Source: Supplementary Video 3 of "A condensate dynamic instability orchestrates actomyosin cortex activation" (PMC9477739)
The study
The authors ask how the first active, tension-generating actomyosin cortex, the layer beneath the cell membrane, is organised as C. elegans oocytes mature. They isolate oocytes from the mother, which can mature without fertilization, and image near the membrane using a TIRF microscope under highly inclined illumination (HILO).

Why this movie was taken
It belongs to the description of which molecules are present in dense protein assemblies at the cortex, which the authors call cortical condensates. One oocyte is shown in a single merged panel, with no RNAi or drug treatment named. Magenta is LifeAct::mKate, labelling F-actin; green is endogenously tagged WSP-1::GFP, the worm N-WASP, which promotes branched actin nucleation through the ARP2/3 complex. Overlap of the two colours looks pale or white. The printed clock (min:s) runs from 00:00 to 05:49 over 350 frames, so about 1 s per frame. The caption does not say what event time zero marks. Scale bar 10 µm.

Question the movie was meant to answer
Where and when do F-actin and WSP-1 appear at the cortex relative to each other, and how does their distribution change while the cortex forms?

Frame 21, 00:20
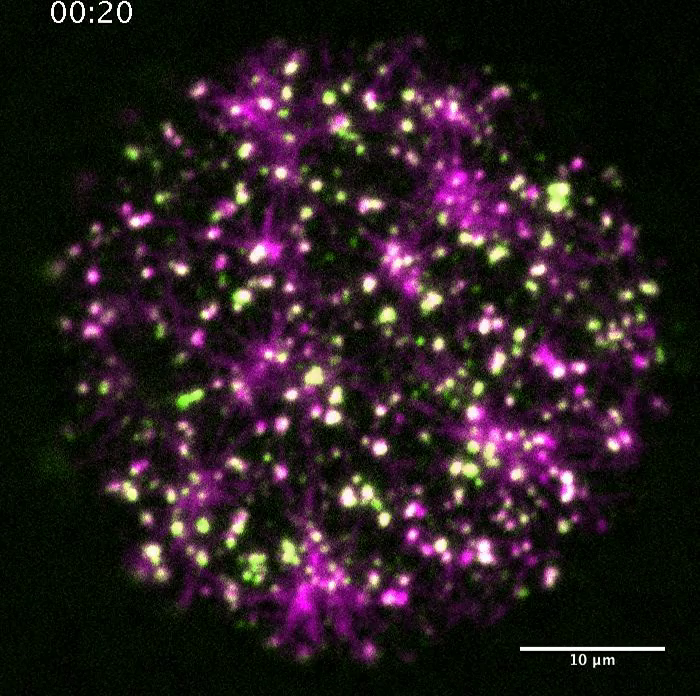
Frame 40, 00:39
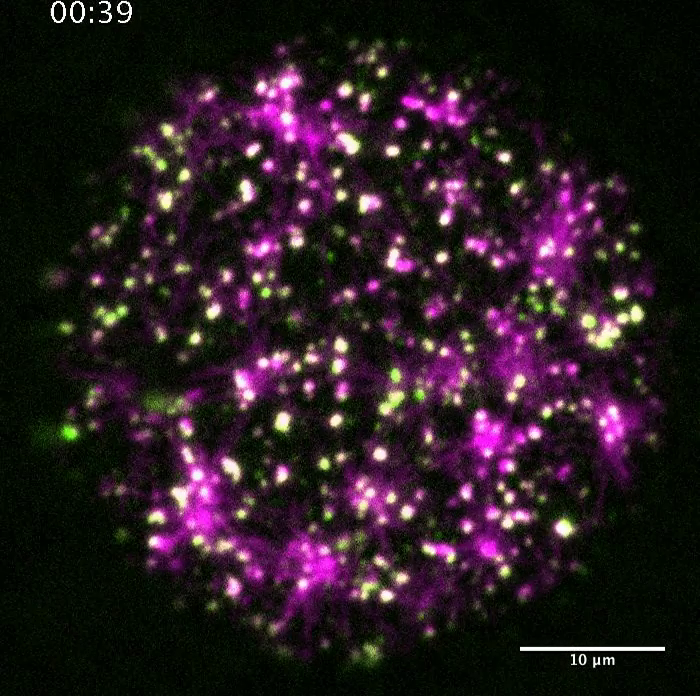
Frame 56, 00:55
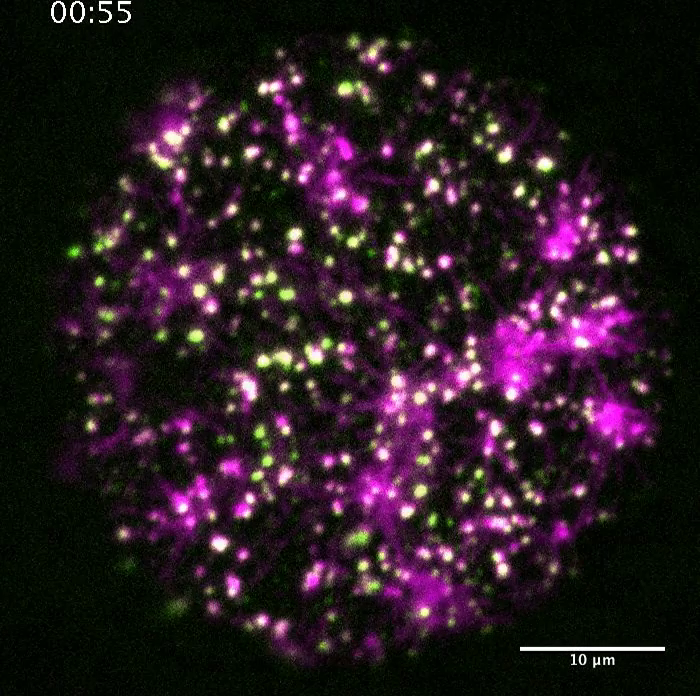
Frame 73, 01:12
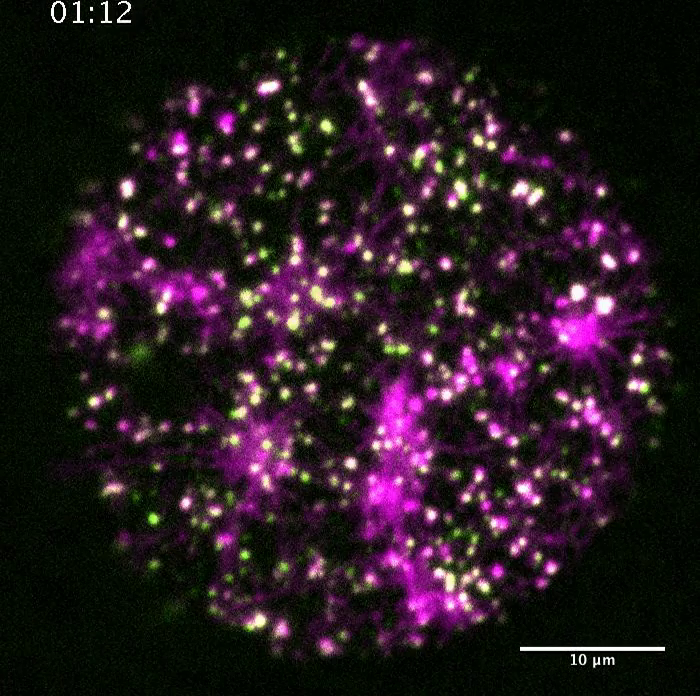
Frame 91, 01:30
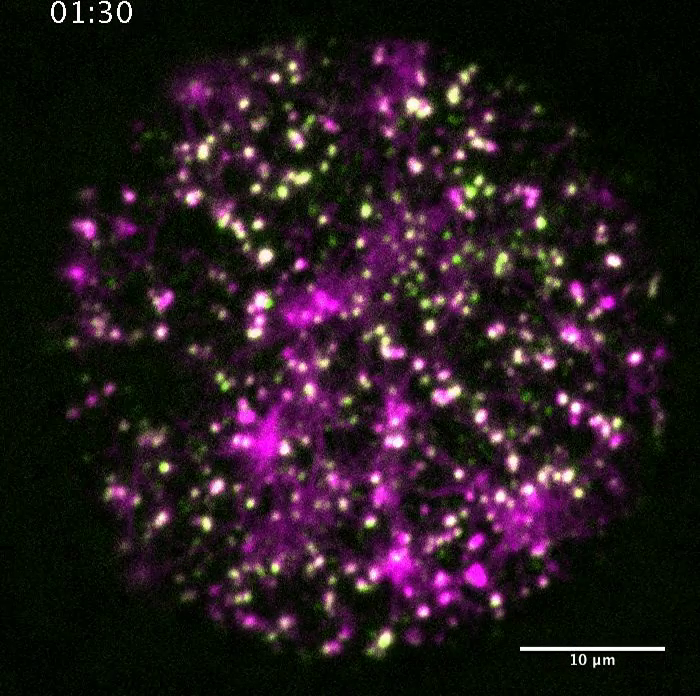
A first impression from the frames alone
WSP-1-rich groups of puncta often mark where the next F-actin meshwork pulse will build. The notes treat puncta and meshwork as largely independent, but the ordered sheets suggest coupling at the scale of several microns. Seen: the right-hand WSP-1 cluster of 00:20-00:39 is followed by the large focus of 00:55. The WSP-1 group below and right of centre at 02:21-02:29 is followed by the Y-shaped meshwork at 02:39-02:49. Bottom WSP-1 puncta at 03:39-03:49 precede the dense star of 03:59-04:08. The curved group of 03:49-04:19 lies where the oblique band thickens at 04:28-04:39. The upper-left group of 04:39 precedes the focus of 04:49-05:09, and the cluster near the right edge at 05:00-05:09 precedes the focus of 05:19-05:29. The apparent delay is about 10-30 s. Counterexample: the WSP-1 arc right of centre at 01:39-01:49 gets no clear focus by 02:05-02:19. Inference: a shared upstream signal (Cdc42 then RhoA), or branched filaments seeding formin or myosin networks, could link the two systems in a slower regional cycle of gap, WSP-1, meshwork, dispersal. These cases were picked by eye, so chance overlap is a real risk.

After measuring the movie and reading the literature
WSP-1 patches tend to brighten before actin pulses
In the one untreated maturing worm egg where it could be measured, WSP-1 droplets in patches a few microns wide tend to brighten about 20 seconds before an actin meshwork pulse peaks at the same spot and to be dimmest about 27 seconds after it, although only about half of the WSP-1 rises are followed by a strong pulse.

Limits first. One untreated oocyte carries this result, and the experiments that would show cause (removing RhoA, formin, myosin or Cdc42 and repeating the measurement) cannot be run from these movies.

The maturing cortex holds short-lived WSP-1/F-actin condensates and a filamentous meshwork that gathers into foci and disperses. The first reader proposed that WSP-1-rich groups often mark the next meshwork focus, from six cases picked by eye. At the positions I read, three fit and three do not.

Measured over the whole cortex, the tendency is real but partial. WSP-1 signal correlates with meshwork at the same place 21 s later (r 0.37) and is lowest 27 s after meshwork (r -0.43); rotated copies never exceed 0.154. The signs hold in 98 and 105 of 111 blocks. Yet 190 of 375 WSP-1 peaks are followed by a strong meshwork, 51% against at most 43% in rotated fields; 180 of 282 meshwork peaks are preceded by high WSP-1, 64% against at most 56%. So WSP-1 raises the odds; it does not mark the site reliably. Filter choice, position and puncta masking do not change the result, while the lead grows from 12 to 27 s. Recurrence near 100 s is weak.

What changes is mainly the condensates themselves: brighter in WSP-1 and poorer in actin while meshwork rises, dimmer and actin-rich while it falls. Their density changes less and spot width not at all.

Cause is untested. WSP-1 barely improves prediction of meshwork, whereas meshwork improves prediction of later WSP-1 somewhat more. This leans away from seeding, towards suppression by the meshwork or a shared oscillator.

Replication is weak. A moderate arx-2 RNAi oocyte has a 33 s lead just above its nulls (41 of 90 peaks followed), with 67 of 101 blocks agreeing and no matching trough. Strong arx-2 RNAi is not a clean negative. A WSP-1/ARX-2 control oocyte cycles regionally but more slowly and has no actin label.

The paper's kymographs show recurring meshwork bands, but I found no measurement of a regional lag in the text, Figs 1 and 3, Extended Data 1, 4 and 9, or the supplement read. It stresses environment-independent growth; patch averages and individual differences can coexist. The nearest outside work is mast-cell waves of N-WASP and Arp2/3 puncta, with formin first. The decisive step is this analysis on the paper's nine control oocytes and after myosin or RhoA depletion.

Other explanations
1) Chance or by-eye picking: only 3 of 6 cases stand, but as a population effect it exceeds all rotated nulls (0.37/-0.43 vs 0.154; 190/375 vs max 43%). 0.03 for this oocyte.
2) Condensate life history alone (WSP-1 then F-actin; median track 8 s): explains green-before-magenta in puncta, but not a puncta-masked meshwork peaking 21 s later. Against dismissing it: the track-duration histogram has a tail to about 80 s. 0.08.
3) Focus or height: both channels should move together and spots widen; they are about a quarter cycle apart and width changes <1%. 0.04. Against dismissing it: diffuse green haze also leads meshwork (0.34 at 18 s), as it would if it came from the puncta (W-G 0.82 at lag 0).
4) Convergent flow: puncta count correlates with meshwork at 3 s (0.20), so flow contributes to counts; the brightness effect peaks at 24 s (0.32). Sole explanation 0.05.
5) Bleed-through or masking by dense actin: WSP-1 minimum falls when meshwork is already below average. 0.02.
6) Shared upstream oscillator (e.g. Cdc42 then RhoA): not distinguishable. 0.4.
7) WSP-1 filaments seed the meshwork: little predictive gain; formin is in pulses, not condensates. 0.12.

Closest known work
PMC9477739 (source, opened): same cells and labels; WSP-1 before F-actin inside condensates. New here: a regional lead over the separate meshwork and dependence of condensate brightness/composition on meshwork phase.
PMC11378572 (opened by keyword), nearest outside the source: mast-cell waves with Arp2/3, N-WASP and FBP17 puncta cycling collectively; formins precede Arp2/3 by about 2-4 s; Arp2/3 inhibition enhances formin waves. Same: collective puncta coupled to a second nucleator. Differs: formin first, seconds not about 20 s, no contractile meshwork. What is left as new is the order and time scale in a C. elegans oocyte.
PMC5354522 (opened by keyword): RhoA pacemaker and NMY-2 foci of about 30 s period in the zygote. Same: pulsatile foci on about 5 um scale. Differs: later stage, faster, no WSP-1 in the passages read.
PMC7705106 (abstract only): Rac/Arp2/3 antagonise Rho in sea star oocytes and sea urchin embryos. PMC9000090 (abstract only): model of RhoA pulses.

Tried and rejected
Rejected as explanations: focus (spot width flat), puncta leaking into the meshwork measure (masking), filter ringing (same unfiltered), travelling offset (zero).
Tests that failed or went against the reading: half the listed cases; 185 of 375 WSP-1 peaks not followed; tiny predictive gain for meshwork; Video 6 trough not reproduced and 67/101 blocks; strong RNAi gives 0.20 at +15 s, so it is no clean negative control; pixel-scale W-to-LifeAct puncta lag peaks at 0 s with a positive skew, giving no clean single-condensate delay to compare; in Video 4 the ARX-2 lag moves from 9 to 21 s with the assumed bleed-through correction, so not used, and its WSP-1 cycle is slower than the main movie's; Video 2 NMY-2 shows no clear rebound within 180 s, so no matching period, though NMY-2 and LifeAct rise together at lag 0, r 0.81, at 5 s per frame. One analysis call returned nothing.

